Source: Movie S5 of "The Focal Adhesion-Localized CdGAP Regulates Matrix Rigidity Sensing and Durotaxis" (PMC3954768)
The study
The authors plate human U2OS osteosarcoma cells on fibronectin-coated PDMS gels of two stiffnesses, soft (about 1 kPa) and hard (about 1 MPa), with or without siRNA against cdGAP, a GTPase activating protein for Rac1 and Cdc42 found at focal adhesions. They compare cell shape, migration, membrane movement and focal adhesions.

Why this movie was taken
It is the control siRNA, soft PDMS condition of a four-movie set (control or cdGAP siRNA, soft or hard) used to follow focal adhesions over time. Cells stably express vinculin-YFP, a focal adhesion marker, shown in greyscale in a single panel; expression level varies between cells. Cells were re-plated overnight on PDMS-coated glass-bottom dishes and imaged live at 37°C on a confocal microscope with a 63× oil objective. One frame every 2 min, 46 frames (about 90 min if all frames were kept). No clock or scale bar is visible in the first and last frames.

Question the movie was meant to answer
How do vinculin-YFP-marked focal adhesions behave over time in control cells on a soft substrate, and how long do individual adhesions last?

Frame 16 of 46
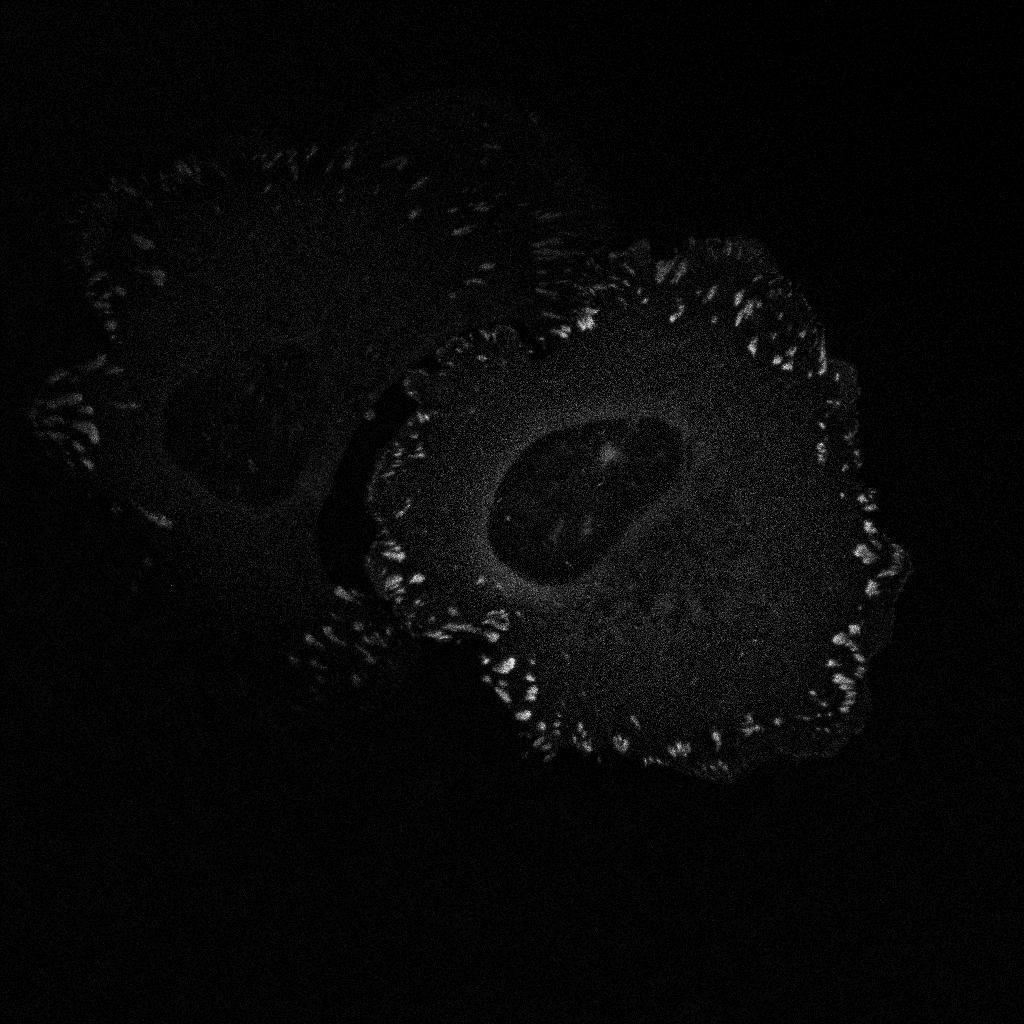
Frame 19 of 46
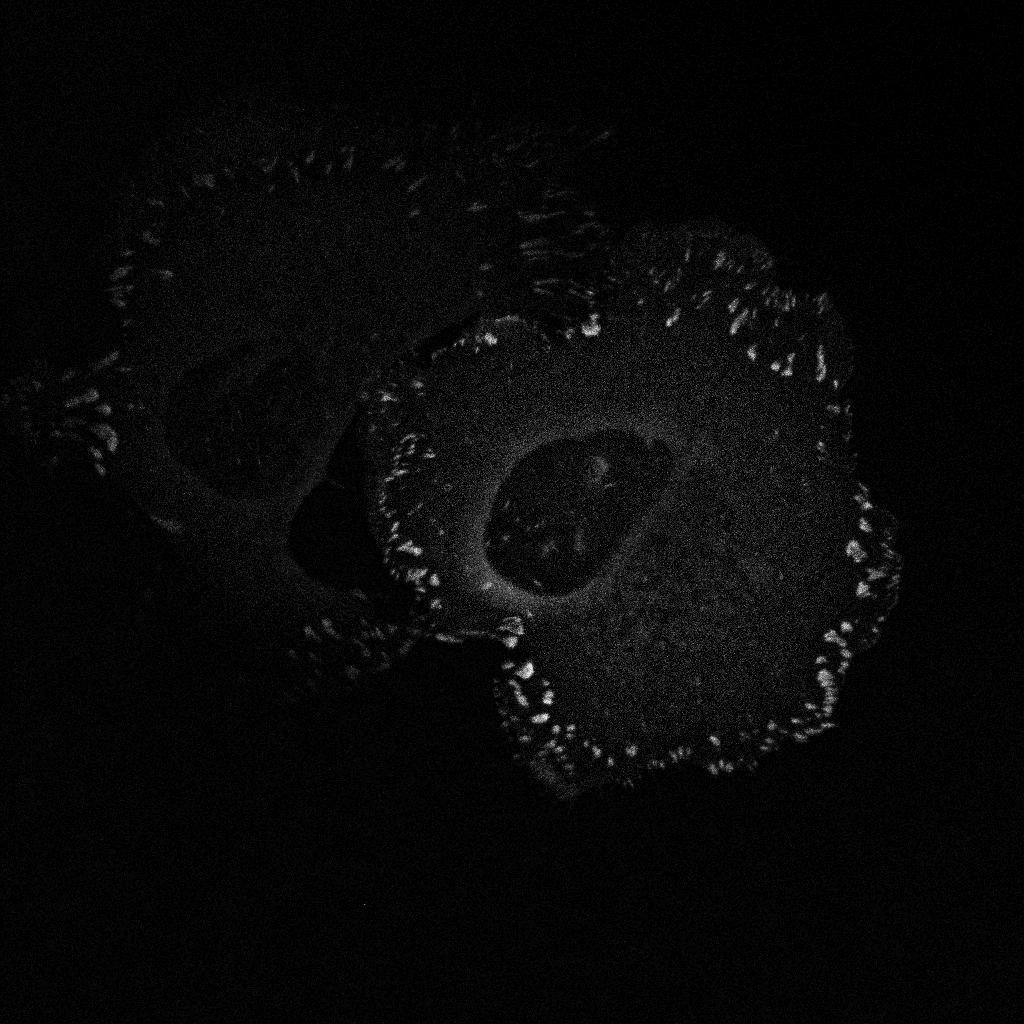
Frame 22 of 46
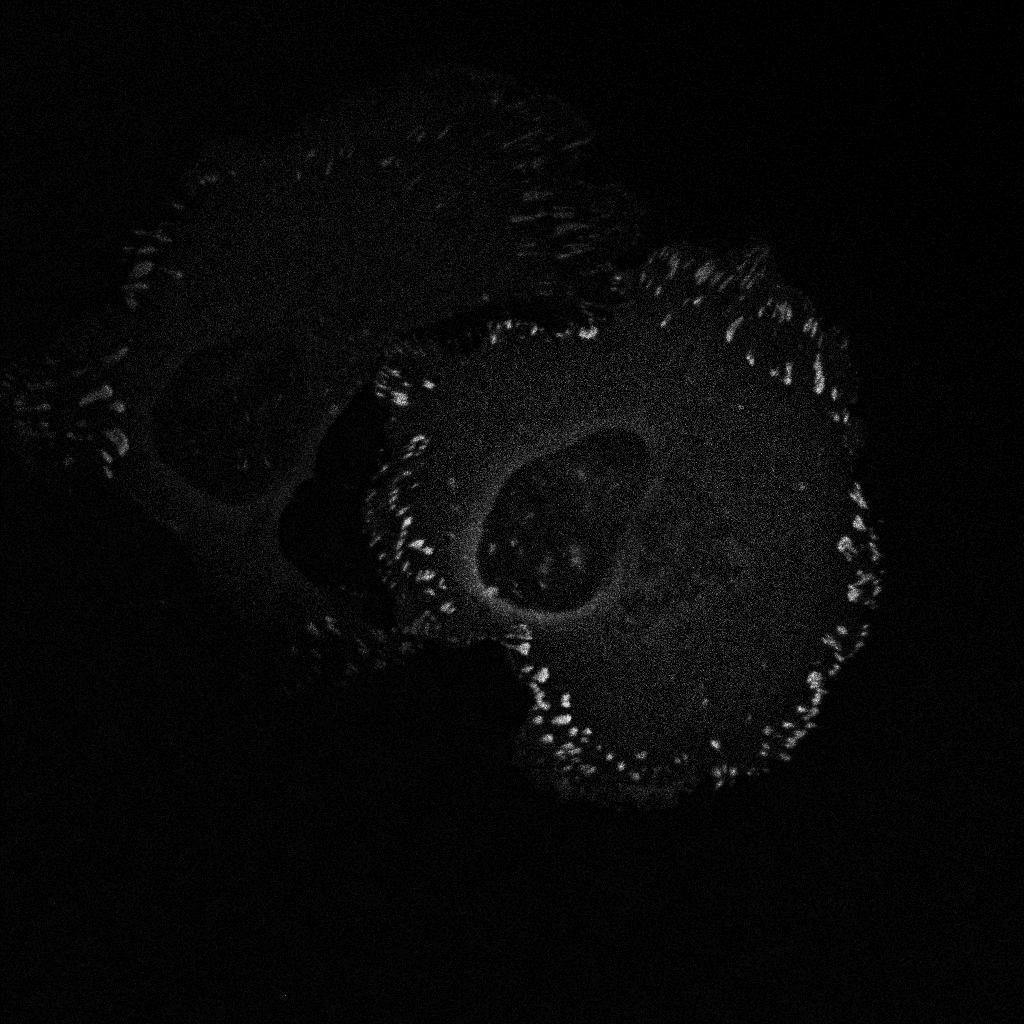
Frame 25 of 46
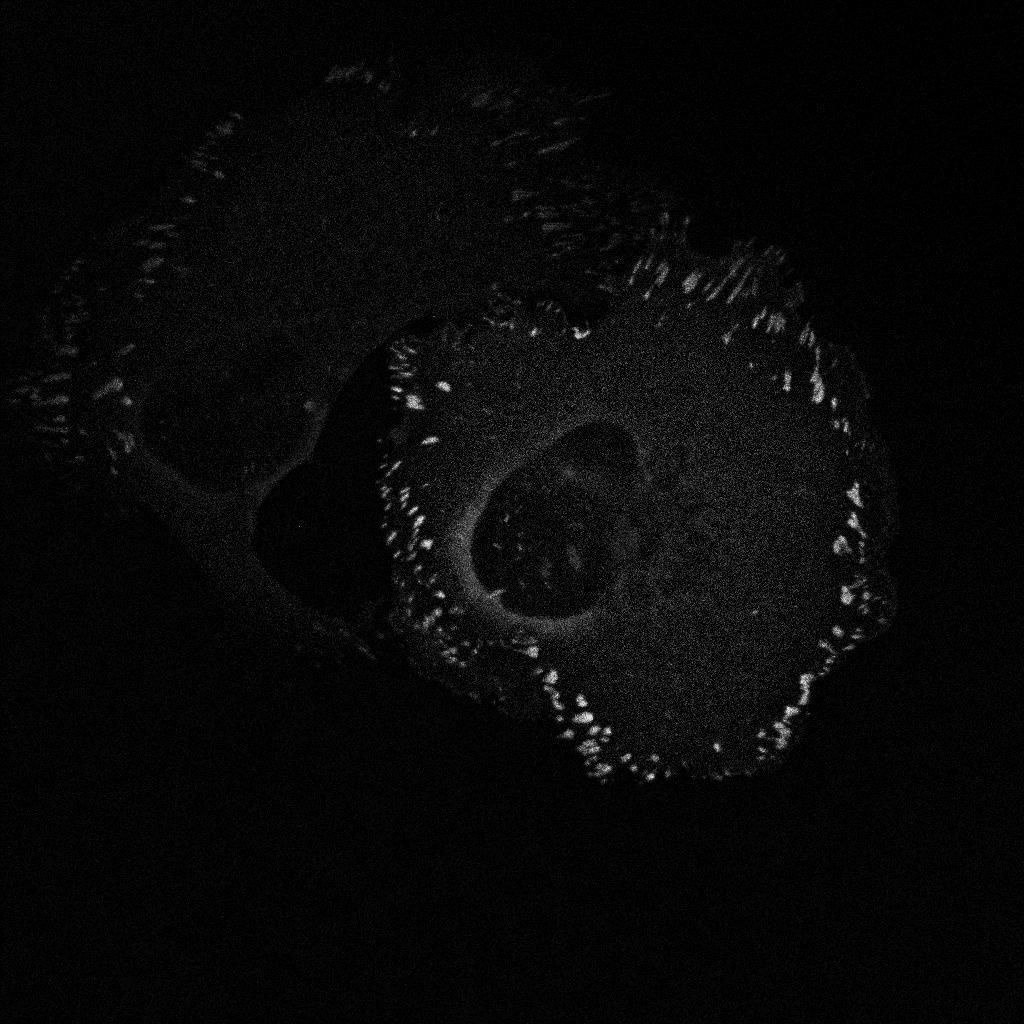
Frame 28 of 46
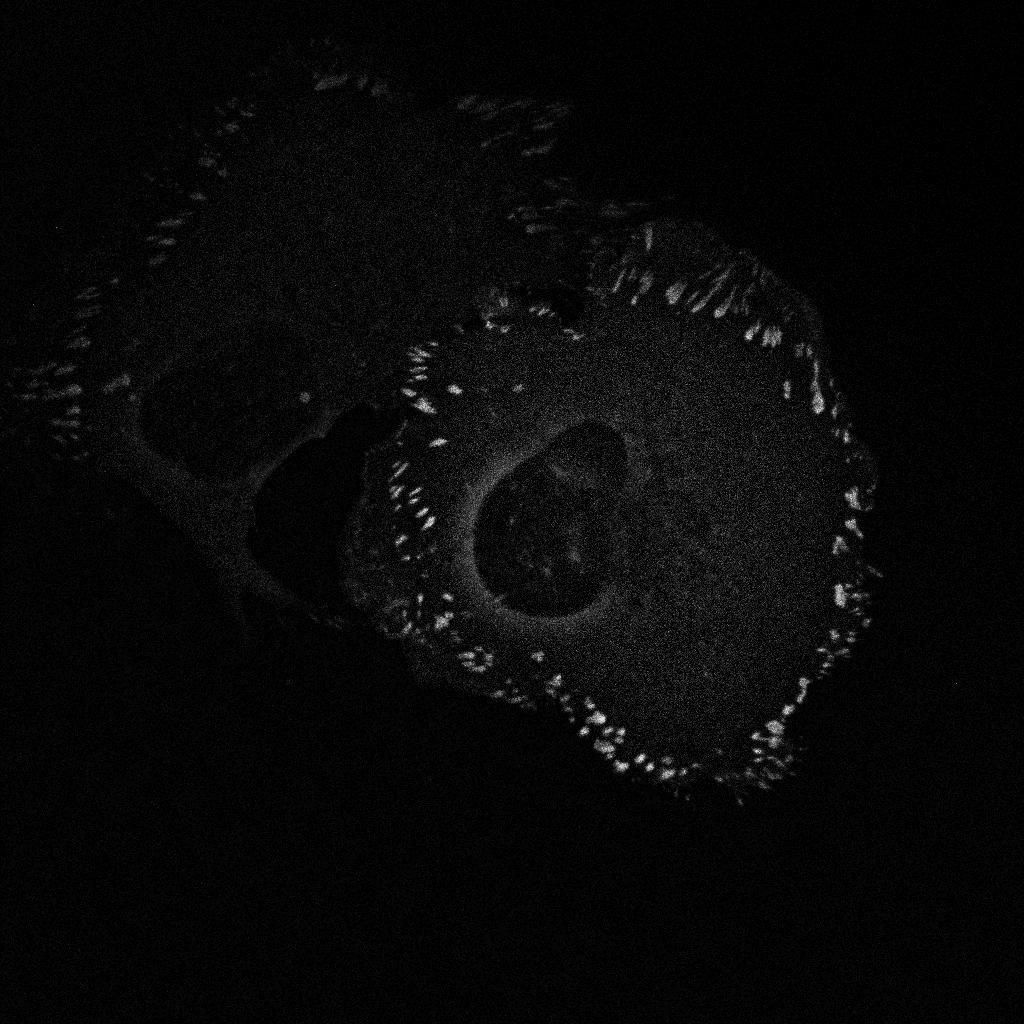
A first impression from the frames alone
Long-lived plaques keep their local pattern while moving inward together. Frames: the chain of plaques on the lower neighbour-facing flank keeps a recognisable arrangement across about frames 16-26 while shifting inward, and plaques elsewhere converge on the cell centre. Inference: a shared shift that preserves spacing is expected if a soft gel is dragged inward, although a coherent actin flow sliding many adhesions could look similar. Vinculin alone cannot separate them. If the gel moves, apparent sliding is slow matrix deformation and many adhesions may never slip.

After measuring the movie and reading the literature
Adhesion clusters glide inward together; cause untested
In one cell on soft silicone, neighbouring adhesion spots glide inward together and roughly keep their spacing, and at one contact a second cell's spots mostly move another way, which favours sliding over dragging of a shared gel but does not prove it.

Nothing in these files images the gel, the fibronectin or actin, so what carries the plaques is untested. Their shared movement is seen; its cause is inferred.

In the one bright cell analysed, neighbouring vinculin plaques less than 20 px apart change spacing by a median 2.5 px while moving about 24 px in eight frames (141 non-independent pairs). Seven tracked plaques of the named lower-flank chain moved 48 px between frames 16 and 26, departing 9 px from pure translation (visible). The pattern holds locally and breaks up with distance, and some lower sectors stop or reverse. Converging flanks argue against stage drift.

Was the gel pulled along? A dimmer neighbour offers one imperfect control. At the lower contact, 41 bright-cell tracks stream right at 2.7 px/frame, while 15 tracks assigned to the dim cell, just upstream, move up and slightly left; none of the 15 follows at more than 1 px/frame. This is one contact of two in one pair of cells; the upper contact was mixed. The assignment used a boundary I drew, and two faint tracks beside it moved right at 3.5-3.9 px/frame. If they belong to the dim cell, 2 of 17 follow. Three of the four nearest dim tracks also move left less than distant ones, as partial drag would produce.

Timing is divided too. The left flank flows steadily for 36 frames, adding up to 85 px, a third of the cell radius, where an elastic gel should settle. Yet the right flank slows from 20 to 7 px per eight frames, and plaques slow with age, as elastic loading predicts. Outward motion is uncommon.

I therefore favour cell-specific actin flow sliding the plaques at about 60%, elastic drag as the main motion at 15%, and irreversible matrix transport at 20%. The last remains open because the soft layer is 90:1 Sylgard, measured at 1 Hz, with fibronectin coated on.

The three other vinculin movies show some shared motion, but two have very few pairs. Coherence exceeds the hard control only for fast-moving plaques, and one movie per condition cannot show a stiffness effect.

Slow sliding is already known: 0.05-0.15 um/min in PMC2535565, against about 0.15 here on an inferred scale. What is left as new is the locally kept spacing on soft PDMS in one cell. The source's Fig 2C shows a row of plaques displaced together, without comment. Beads plus labelled fibronectin would separate sliding, creep and peeling.

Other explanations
1. Elastic gel dragged inward as the main motion: about 15%. For: kept spacing, slowing with age, slowing right flank, nominal 1 kPa gel, reduced leftward motion in 3 of the 4 nearest dim tracks. Against: unlike motion of two cells' plaques 20-50 px apart, steady left-flank flow, scarce outward motion. Gel tearing between two opposed cells is not excluded.
2. Irreversible matrix transport (silicone creep or fibronectin peeling): about 20%. For: soft layer is 90:1 Sylgard 184, modulus measured at 1 Hz, fibronectin coated without stated covalent coupling; explains steady flow without recoil. Against: most upstream dim plaques are not drawn in. Untested.
3. Mixture with no dominant cause, or tracker linking of successive plaques: about 5%. The named chain can be followed by eye.
4. Stage drift or display artefact: <1%.

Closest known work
Nearest: PMC2535565 (passages read). REF-52 adhesions move at 0.05-0.15 um/min while actin or myosin in attached fibres flows faster; it cites Smilenov 1999 on focal adhesion motility in stationary fibroblasts (not opened). Same: slow adhesion sliding at about this speed. Left as new: only the measured local spacing of a plaque group on nominal 1 kPa PDMS, in one cell.
PMC8007706 (passages read): beta3-integrin flow in NIH-3T3 adhesions 0.21 um/min wild type, 0.42 mutant, linked to actin. Differs: mutants, no plaque-group spacing in passages read.
PMC11217342 (passages read): KANK1/microtubule-triggered centripetal sliding, then rapid disassembly. Differs: triggered, short-lived.
PMC3184124 (passages read): Sylgard 184 at 67-75:1 is 1.5-0.8 kPa initially; no creep result in passages read.
PMC3391238 (passages read): clutch background only.
The search was open-access titles and abstracts only, so absence of a closer paper is weak evidence.

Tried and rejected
Fixed debris as a drift marker: did not persist. Age-dependent slowing as proof of gel loading: confounded with position; 123 old-young neighbour pairs move at 2.64 and 3.23 px/frame. Inner plaques are slower than outer ones (2.74 v 3.44, n=375), which fits either a compressing gel or decaying actin flow. Soft-hard contrast as a stiffness test: one movie each, no advantage for slow plaques. Upper contact zone: mixed, not counted as support. Patch strain: 7-10 plaques, too few for an affine fit. Not done: blind assignment of plaques to the two cells; no tool calls remained.

